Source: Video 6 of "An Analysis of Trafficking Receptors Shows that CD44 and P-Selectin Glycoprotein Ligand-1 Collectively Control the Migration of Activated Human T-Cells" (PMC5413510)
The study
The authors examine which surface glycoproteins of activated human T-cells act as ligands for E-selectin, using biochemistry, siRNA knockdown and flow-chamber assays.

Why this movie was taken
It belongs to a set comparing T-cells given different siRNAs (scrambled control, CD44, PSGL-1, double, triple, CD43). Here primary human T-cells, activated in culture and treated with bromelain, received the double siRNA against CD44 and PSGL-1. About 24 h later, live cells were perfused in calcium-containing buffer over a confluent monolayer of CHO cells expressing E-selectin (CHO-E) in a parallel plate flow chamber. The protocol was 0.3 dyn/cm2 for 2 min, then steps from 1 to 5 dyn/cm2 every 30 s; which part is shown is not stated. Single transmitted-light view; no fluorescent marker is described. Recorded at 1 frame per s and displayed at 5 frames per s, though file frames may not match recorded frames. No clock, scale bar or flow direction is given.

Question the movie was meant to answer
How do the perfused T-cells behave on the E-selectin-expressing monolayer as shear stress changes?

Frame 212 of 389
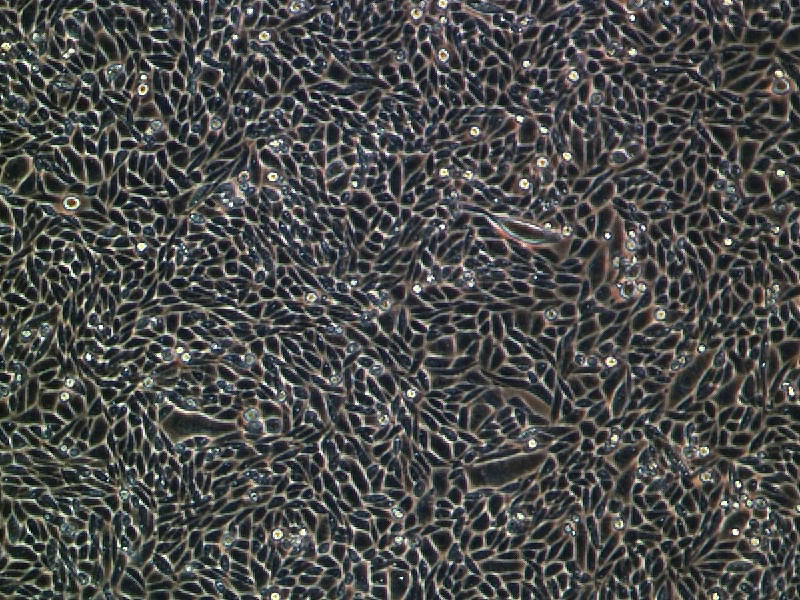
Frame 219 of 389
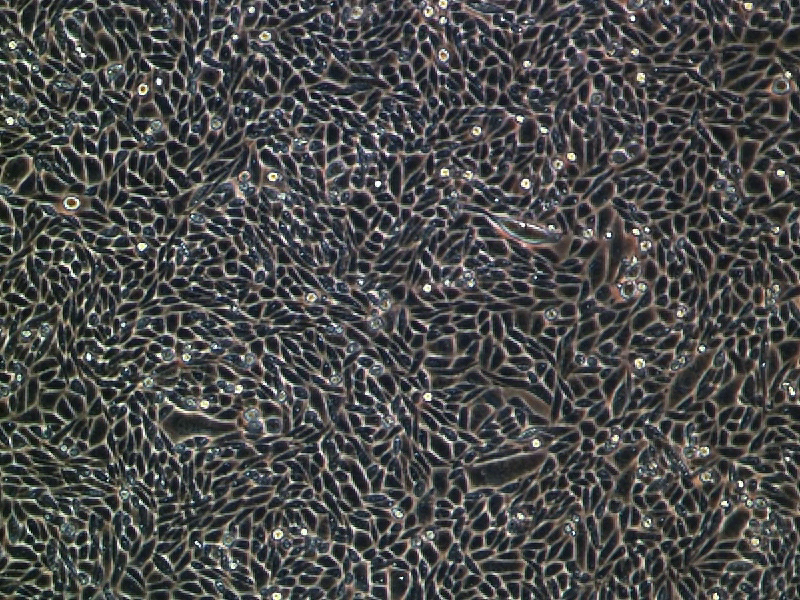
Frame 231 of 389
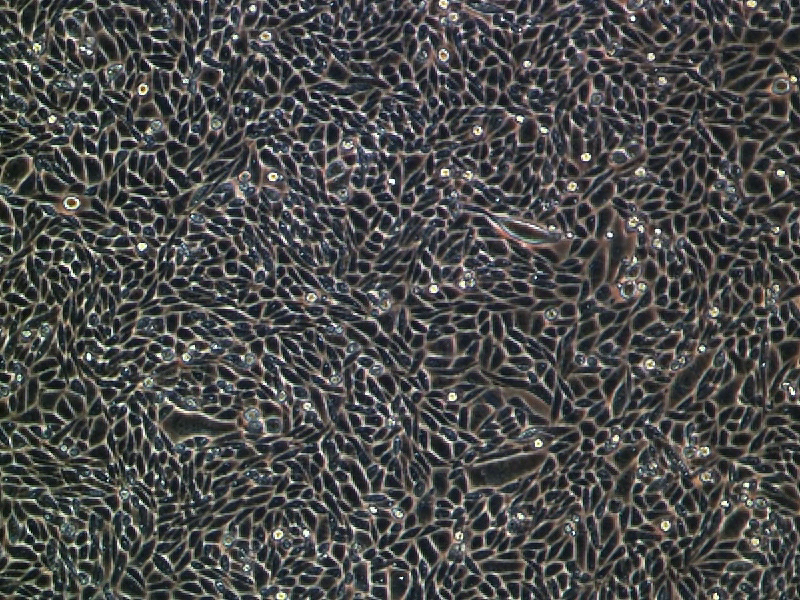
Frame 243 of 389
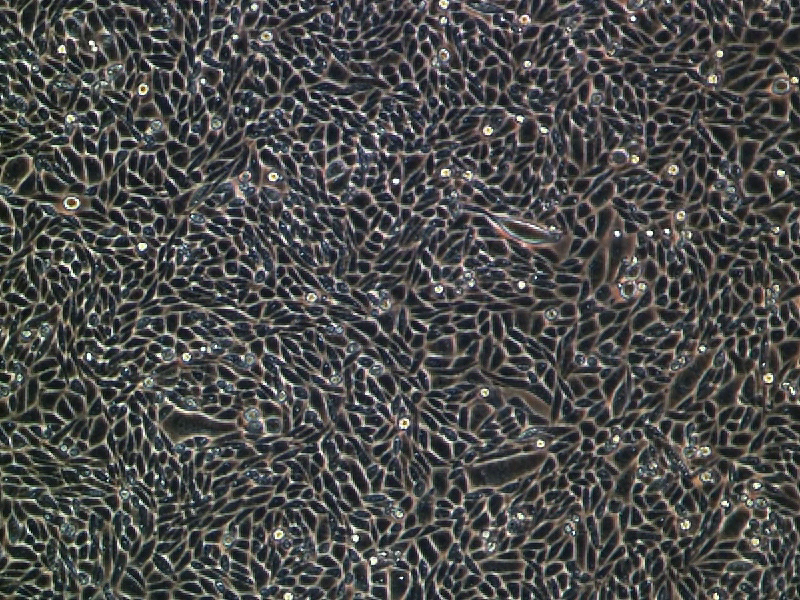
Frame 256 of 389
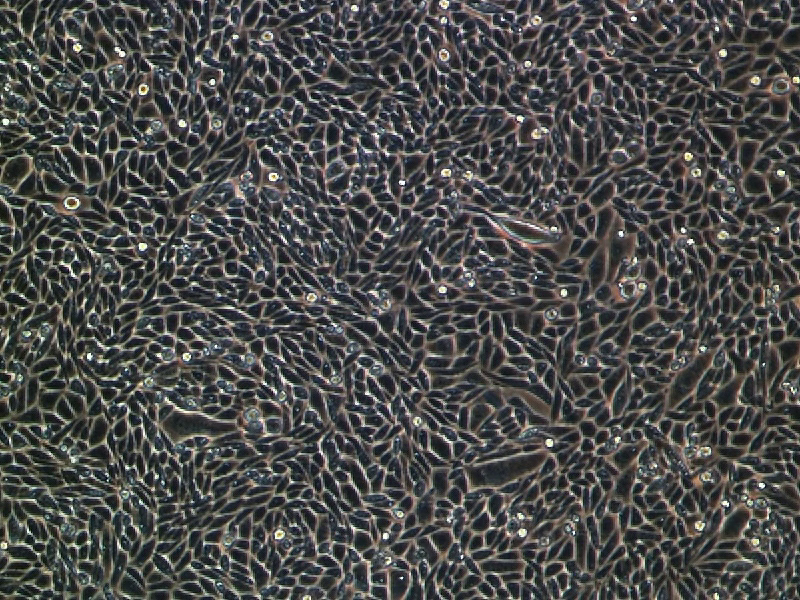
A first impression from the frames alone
One double-knockdown T-cell can apparently be followed through five or more shear rises, giving a single-cell force-speed record. Seen: what looks like the same T-cell enters this lane near frame 212 and is still attached at 389, roughly twenty diameters farther on. By eye it creeps at a few hundredths of a diameter per frame around 243-267. It moves at about a tenth around 270-300, somewhat faster to 357, about a third around 357-366, then slows again as it meets the cluster. It does not visibly quicken at the 243 rise, when many other cells surge. Inference: a cell depleted of CD44 and PSGL-1 can form new bonds fast enough to roll through the series without detaching, and its speed does not follow the population average. A low-ligand cell would be expected to slip or release; this one may keep ample residual ligand or have been poorly silenced.

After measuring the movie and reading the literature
One T-cell kept rolling through repeated flow increases
One and the same T-cell, from a batch depleted of two adhesion proteins, rolls without letting go through about six increases in flow, but a similar small minority of cells does so in the control and triple-knockdown movies, so it is most simply ordinary cell-to-cell variation.

Whether this cell was depleted of CD44 and PSGL-1 cannot be told from the movie: that would need staining. What can be tested is whether it is one cell, whether it tracks the flow, and whether it is unusual.

It is one cell. A kymograph shows an unbroken trace from about 211 to 389. The reader's refuting test was two cells trading places. A second cell does come up behind at 229-241 and then leaves ahead, while the bright cell stays. The dimming at 365-366 is the same cell crossing a CHO border. The by-eye speeds are accurate: 0.04, 0.12, 0.18, 0.41 and 0.25 diameters per frame. The distance is nearer 28 diameters than 20.

The flow steps are read from the other cells. They jump here at 181, 212, 242 and 362, weakly at 299; the 272 and 332 steps are filled in from the triple-knockdown movie's 30-frame rhythm. So about six rises, four of them resolved in this movie. Absolute shear is inferred.

The cell is flat at 242, then quickens near 271, 305, 334 and 359-366. It follows force with one miss. That miss is common: 8 of 16 tracked cells here did not clearly quicken at 242, 46% of 52 in scrambled and 47% of 30 in triple knockdown. A sticky spot on the monolayer may have helped, but only two other cells crossed it, too few to tell.

Is such persistence special? Of cells rolling at 226-240, 2 of 35 here were still tracked past the last rise, against 7 of 94 in scrambled and 4 of 49 in triple knockdown (kymographs). In the CD44 movie it was 0 of 52, and the PSGL-1 movie's two were mostly stalled. So persistent rolling is a minority behaviour shared by control and triple-knockdown cells, not shown in every condition. These are lower bounds from a simple tracker, one field each. A strict no-jump filter passed few long chains anywhere and narrowly failed this cell too (9.2 against 9 px).

The paper plots only rolling-cell numbers (Figure 4C), and nothing single-cell appears in Figure 3 or the supplement. It does say binding remains without CD44 and PSGL-1 and suggests glycolipids or minor ligands. Its blot keeps a faint CD44 band. The nearest paper, on double-knockdown U937 cells, also finds continued rolling on E-selectin, and persistent E-selectin rolling is known.

The record is real. The best reading is an ordinary persistent roller with some remaining ligand; which ligand, and whether this cell was silenced, is untested.

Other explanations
1. Two cells swapping places: seen not to happen from 212 on (about 3%). For: a second cell is close at 229-241. Against: full-rate crops and continuous trace.
2. Local substrate held the cell near x 430-447, so the flat response at 242 is about place (about 40% as contributor). For: a follower stalled just upstream. Test: other cells crossing x 428-450 in this lane; only two did, 4 and 3 frames each, one of them (215-221) passing quickly. Too few to decide, and leaning against.
3. This cell was poorly silenced (about 30% as contributor). For: faint residual CD44 band. Against: triple-knockdown cells persist too, though they may also be poorly silenced. Needs staining; cannot be run.
4. Unusual force-strengthened bonding specific to double-depleted cells (about 4%). Against: scrambled 7/94 do the same. The reader's 'new bonds form fast enough' is untested.
5. Artefact: 12-frame intensity jumps look like compression keyframes and drift is at most 0.15 px, far below the travel. Rejected.

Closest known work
Nearest: PMC6770432 (opened). U937 cells with PSGL-1 and CD44 reduced by at least 90% were still recruited on E-selectin (down 43%) and rolled faster. Same double depletion; differs in cell line, constant shear and 1-4 s tracks. What is left as new is only a minutes-long single-cell track over stepped shear in a primary T-cell.
PMC5413510 (source, opened): residual binding after double knockdown; population counts only.
PMC5663538 (opened): rolling persistence on E-selectin near 100% with negligible shear dependence; no knockdown, no stepped record of one cell in the passages read.
PMC4960646 (opened): in HL-60, glycosphingolipids stabilise slow E-selectin rolling; a candidate residual ligand, not tested here.

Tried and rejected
Streak length of free cells as a flow gauge: failed, streaks fade after about 210. Step response versus mid-plateau null: median speed ratio 1.46 versus 0.90 here, so steps are detectable, but in scrambled only 0.97 versus 0.86, a weak separation. Local-substrate test: only two other cells crossed. Strict identity filter: 0 of 5 here, see best explanation. CD43 movie: tracking and step finding failed. The other main-movie cell reaching late frames (93-374) had another cell arrive at its spot at about 160-165; it is continuous after 180 with jumps up to 13.8 px.

